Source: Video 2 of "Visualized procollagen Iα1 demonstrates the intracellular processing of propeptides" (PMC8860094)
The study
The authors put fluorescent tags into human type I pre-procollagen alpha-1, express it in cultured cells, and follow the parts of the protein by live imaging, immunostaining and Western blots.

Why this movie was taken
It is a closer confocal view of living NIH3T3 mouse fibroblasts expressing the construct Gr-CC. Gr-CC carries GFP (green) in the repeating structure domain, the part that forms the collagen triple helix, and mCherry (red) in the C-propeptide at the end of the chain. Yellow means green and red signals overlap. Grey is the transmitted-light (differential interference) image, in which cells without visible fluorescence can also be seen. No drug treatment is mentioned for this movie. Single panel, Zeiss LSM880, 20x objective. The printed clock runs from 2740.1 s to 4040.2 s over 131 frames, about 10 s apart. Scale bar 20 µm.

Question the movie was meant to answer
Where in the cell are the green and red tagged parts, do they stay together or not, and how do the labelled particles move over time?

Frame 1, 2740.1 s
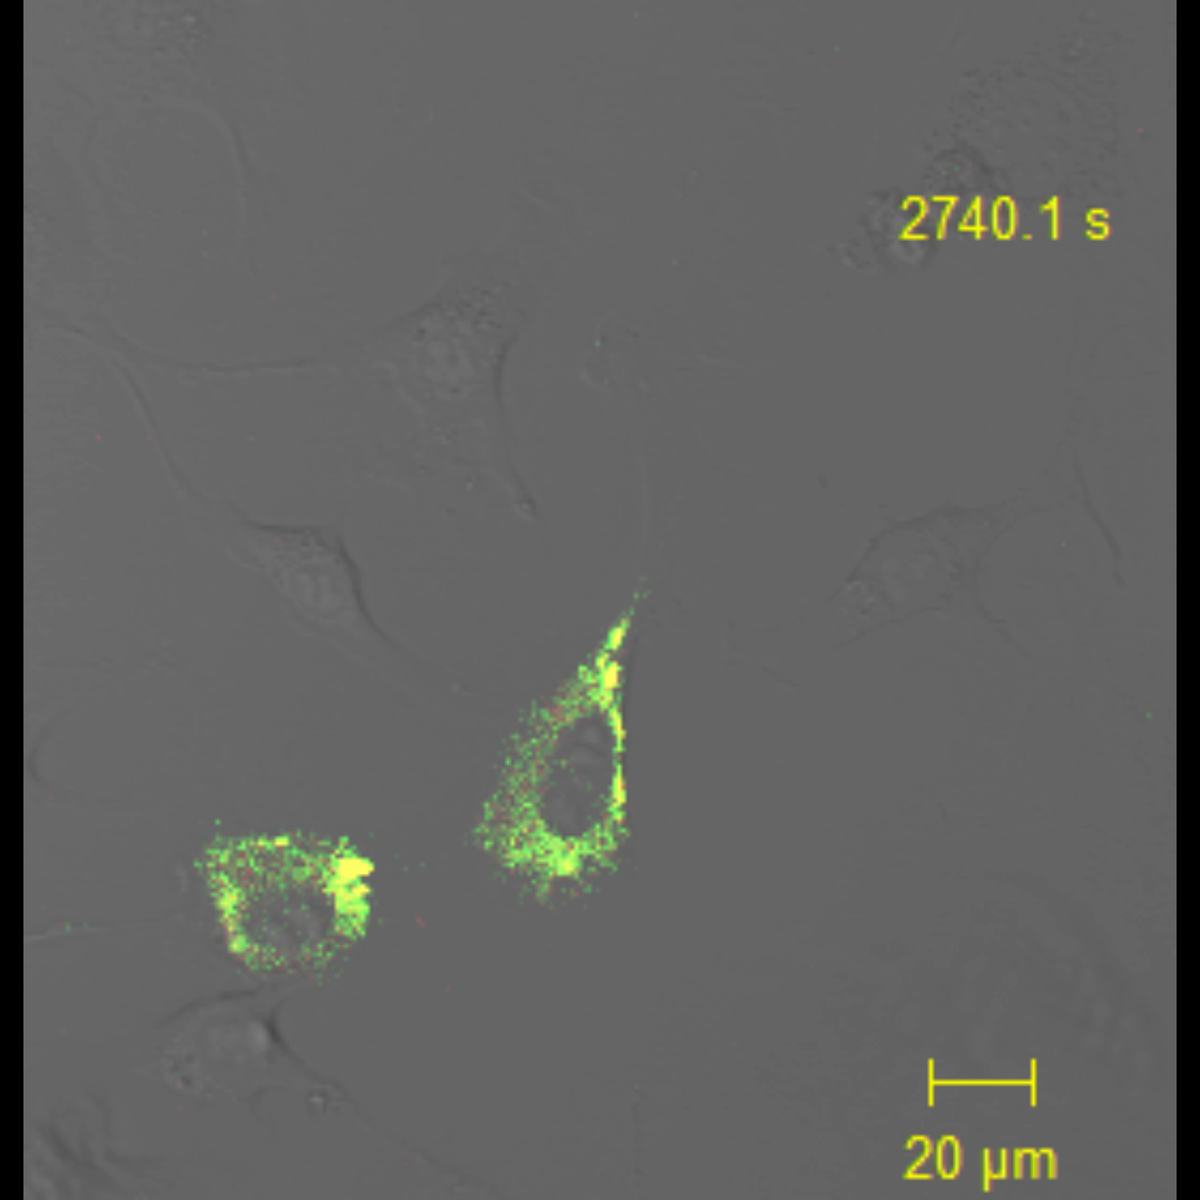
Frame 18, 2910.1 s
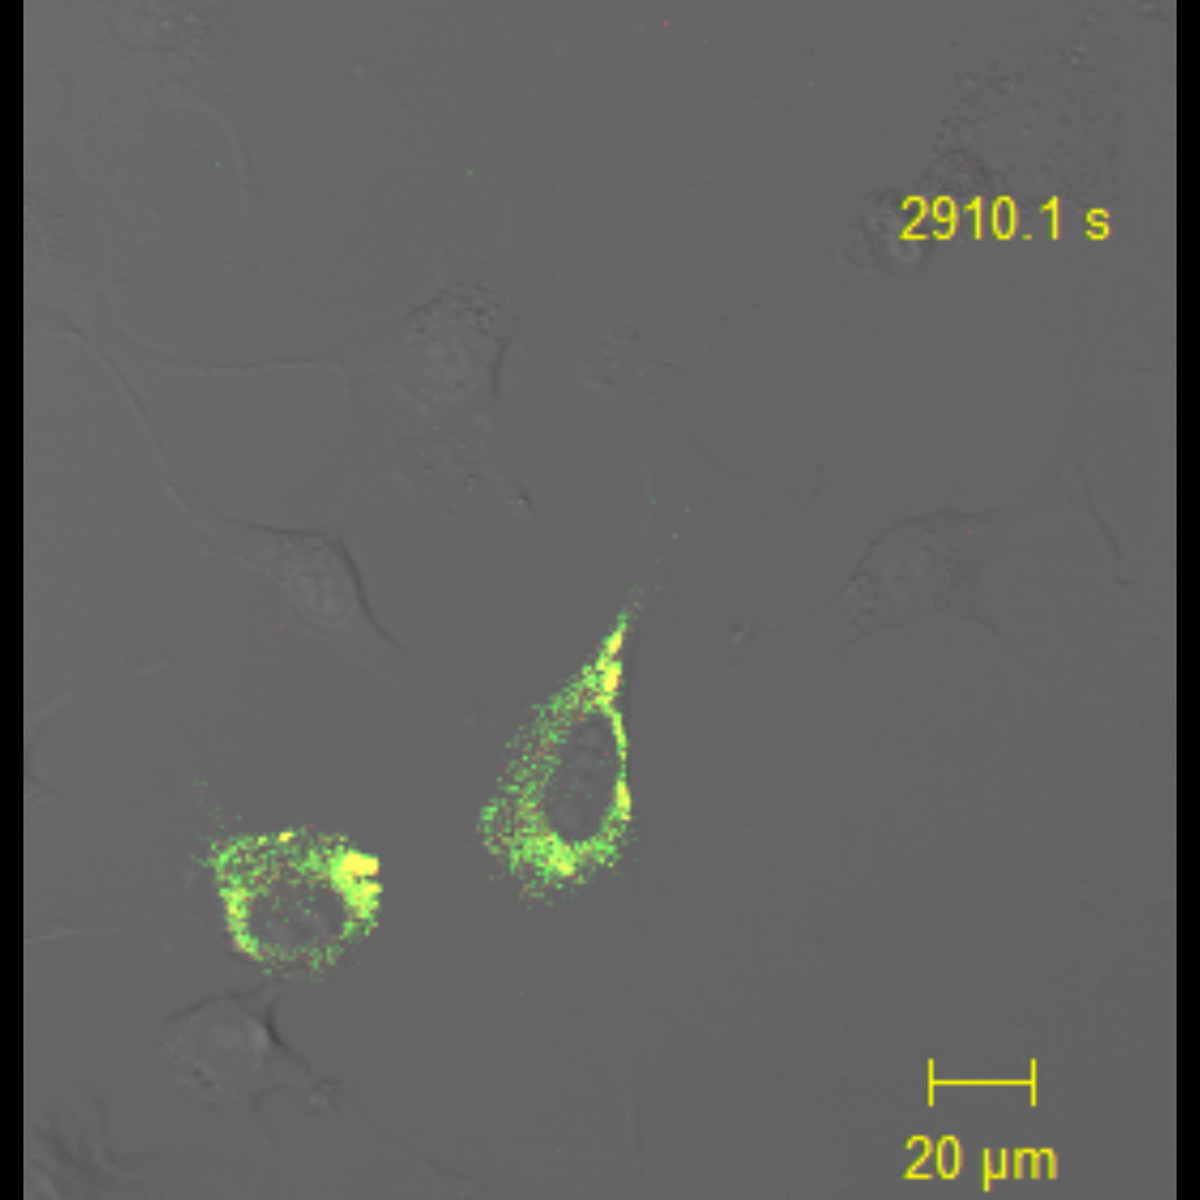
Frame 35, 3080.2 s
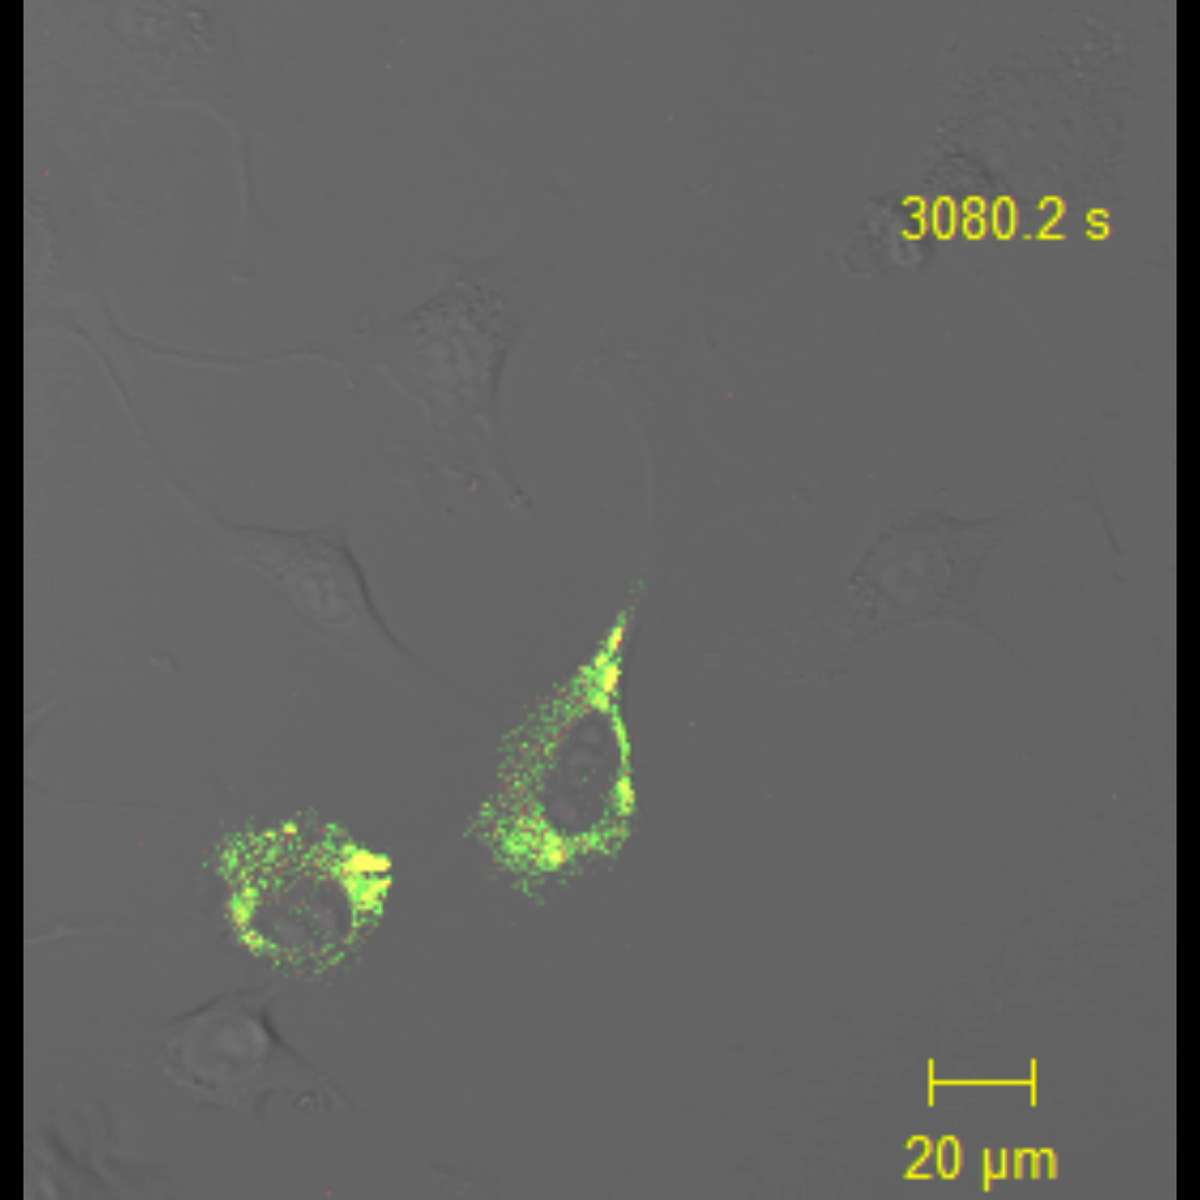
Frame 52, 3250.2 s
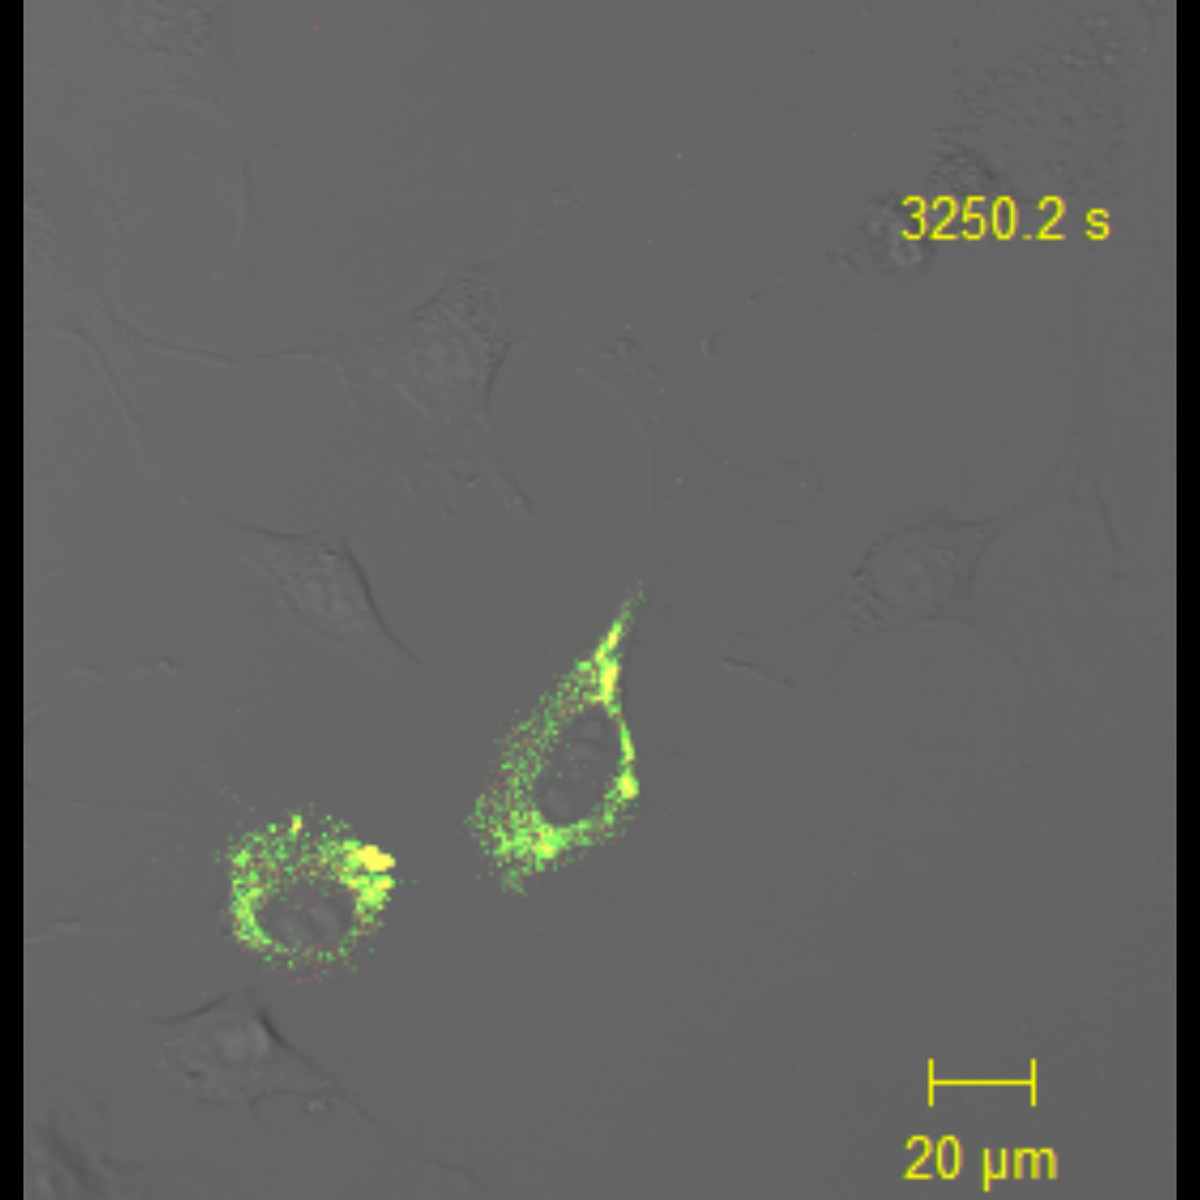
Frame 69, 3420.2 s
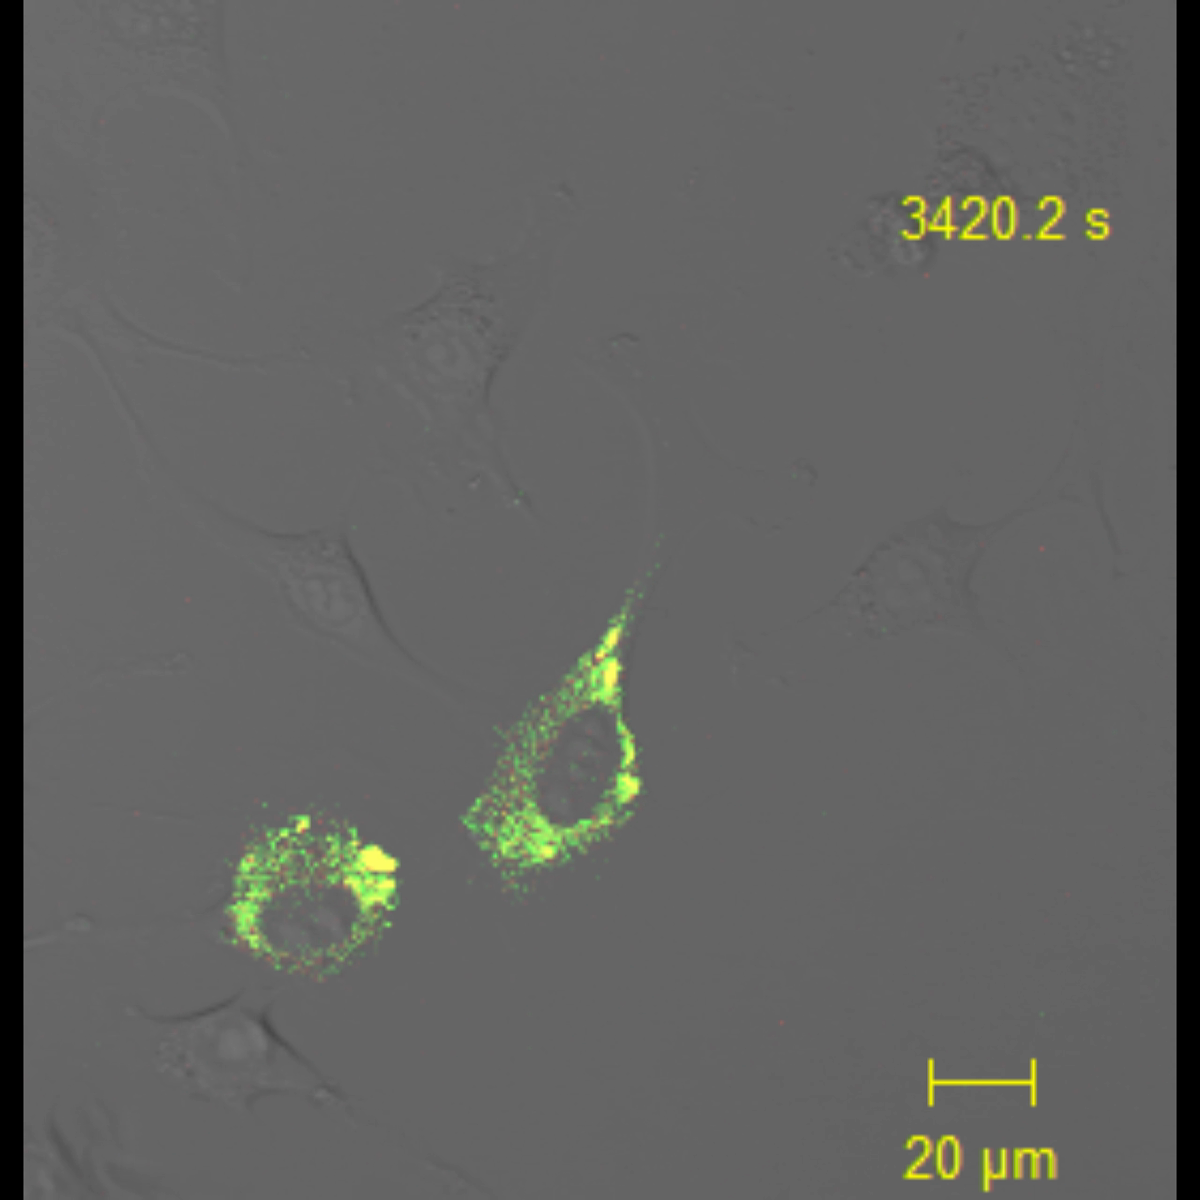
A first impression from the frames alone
A small body carrying both GFP and mCherry stays at the margin for the whole movie and becomes rounder and more isolated. Seen: a small compartment with both tags lies as a short streak within the flat upper edge at frame 1. It stays with that edge as the edge bulges into a dome. By about frame 103 it sits as a rounded spot at the apex, with sparse meshwork around it. It moves with the margin rather than the nucleus, and its shape keeps changing. Known: carriers on microtubules usually move much faster, and procollagen can also accumulate in ER-derived or autophagic compartments. Inference: this could be a tethered large carrier, a stalled ER exit domain or an ER-derived degradative body. Retained GFP argues against a strongly acidic lumen. It is the only discrete labelled particle that can be followed individually throughout, so it is the best candidate for learning what happens to an isolated packet of procollagen.

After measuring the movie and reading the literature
A lasting two-colour collagen spot near cell edge
In one fibroblast, one small spot carrying both ends of the collagen precursor persists near the labelled edge for at least 22 minutes while the labelled network around it thins, but it is not the only lasting spot and the movie cannot tell what it is.

The tests that would identify this body cannot be run: the movie has no organelle marker, z-stack, FRAP or unclipped raw data. What follows is one spot in one cell.

The compact fibroblast holds a small spot carrying both the GFP helix tag and the mCherry C-propeptide tag in 131 of 131 frames. Its largest step is 0.54 µm per 10 s, and no nearby peak exceeded 72% of its brightness. It is very probably one object for at least 1300 s.

Its surroundings empty: ring green falls from 26 to 10 units while the spot's own signals hold steady. It moves from 10.8 to 14.9 µm from the nucleus, much of its path being whole-cell shift. Whether it stays with the margin depends on what margin means. With the spot masked, it stays loosely 1.6-2 µm inside the faintest label (unstable fits), but passes from inside to outside the denser meshwork at both higher thresholds. That suggests meshwork retreat, yet bleaching or defocus of the network was not separated, and clipped green pixels in the region fell from 921 to 592. The plasma membrane was not located.

Two of the reader's claims fail. Elongation rises and falls with no trend (Spearman p = 0.15). And six of 27 red peaks, three of them bright bodies in the other cell, were followed for at least 114 of 125 frames. In Video 3, 3 of 17 mCherry peaks lasted all 80 frames; nothing there tests GFP or isolation.

A feature not in the reader's note: the spot is redder than peripheral reticulum of equal green, above every matched patch in 20 of 22 usable frames, and also in unclipped shoulders. Against this, 11 of 33 sampled frames had too few matches, and when dense store-side patches are included it is unremarkable in some frames.

Identity is inference. Long residence makes a free carrier unlikely. An ER-attached accumulation fits best, given the paper's dilated GFP-positive ER profile and published procollagen I condensates of 0.5-1.4 µm. A lysosome is a serious rival: Fig S9 shows lysosomes enriched for mCherry over GFP, including peripherally, the same direction as the red excess; steady GFP opposes only a strongly acidic one.

Fig 3B is from this movie but follows a green particle in the other cell, and the passages read do not discuss this body. Discrete procollagen spots at the ER and lysosomes are published. What remains new is only a modest single case.

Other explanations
1. Lysosome/autolysosome (about 28%). For: red excess is what degraded or quenched GFP would give; Fig S9 reports 21.1% of mCherry and 5.94% of GFP with lysosomes, including peripheral ones. Against: bright, steady GFP for 22 min, R/G drifting slightly down, not up (0.756 to 0.716, p = 0.006). This argues against a strongly acidic lumen only; clipping limits it. Untested: no lysosome dye.
2. Tethered post-ER carrier (about 8%). For: two tags, peripheral. Against: at least 22 min of residence. Untested: no docking or coat marker.
3. Fold or bulge of continuous ER (about 7%). For: single plane, changing edge. Against: red excess in equal-green shoulder pixels is not expected from thickness alone. Untested: no z-stack.
4. Display artefact or replacement (about 2%). Clipping inflates yellow in the core but not the shoulders; replacement is unlikely at 0.54 µm maximum step and no rival peak over 72%, but swaps faster than 10 s cannot be excluded. Stuck debris is unlikely, as it travels with the cell.
For the isolation alone: retreat of the meshwork, versus its bleaching, dimming or leaving focus; not separated.

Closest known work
Nearest opened: PMC13255678 (J Cell Biol 2026, passages): procollagen I condensates in ER of stellate cells, 0.5-1.4 µm, 53-613 per cell, at exit sites, fusing and splitting, recovering in FRAP, not lysosomal. Same: compact procollagen I body of similar size, live. Different: marker-defined. Left as new: only that one two-tag body was followed 22 min while its surroundings thinned.
PMC8860094 (source, passages and figures opened): same construct; particles and lysosomal C-propeptide; body not followed.
PMC6331724 (EMBO J 2018, passages opened): procollagen II spots form at ER, gain LC3, leave for lysosomes. Same: discrete spots. Different: type, markers, departure.
PMC6310809, PMC10511052: abstracts only; procollagen I and IV carriers; transport, not stationary.
PMC6425932 (Lu 2018): tried, not available. Omari 2018 known only as cited in PMC13255678.

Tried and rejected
Margin distance from a mask containing the spot: circular, replaced. First two nucleus trackers leaked outside the cell, replaced by ray casting. A fainter left-hand partner was followed in a windowed track, but a free track kept it only 52 of 125 frames: no claim. Roundness trend rejected. Unrestricted red comparison gave a weaker result than the restricted one; both reported. DIC from the blue channel carries codec artefact around the label. Red/green change over time too small and partly clipped to interpret. Isolation was not measured for the other persistent bodies.

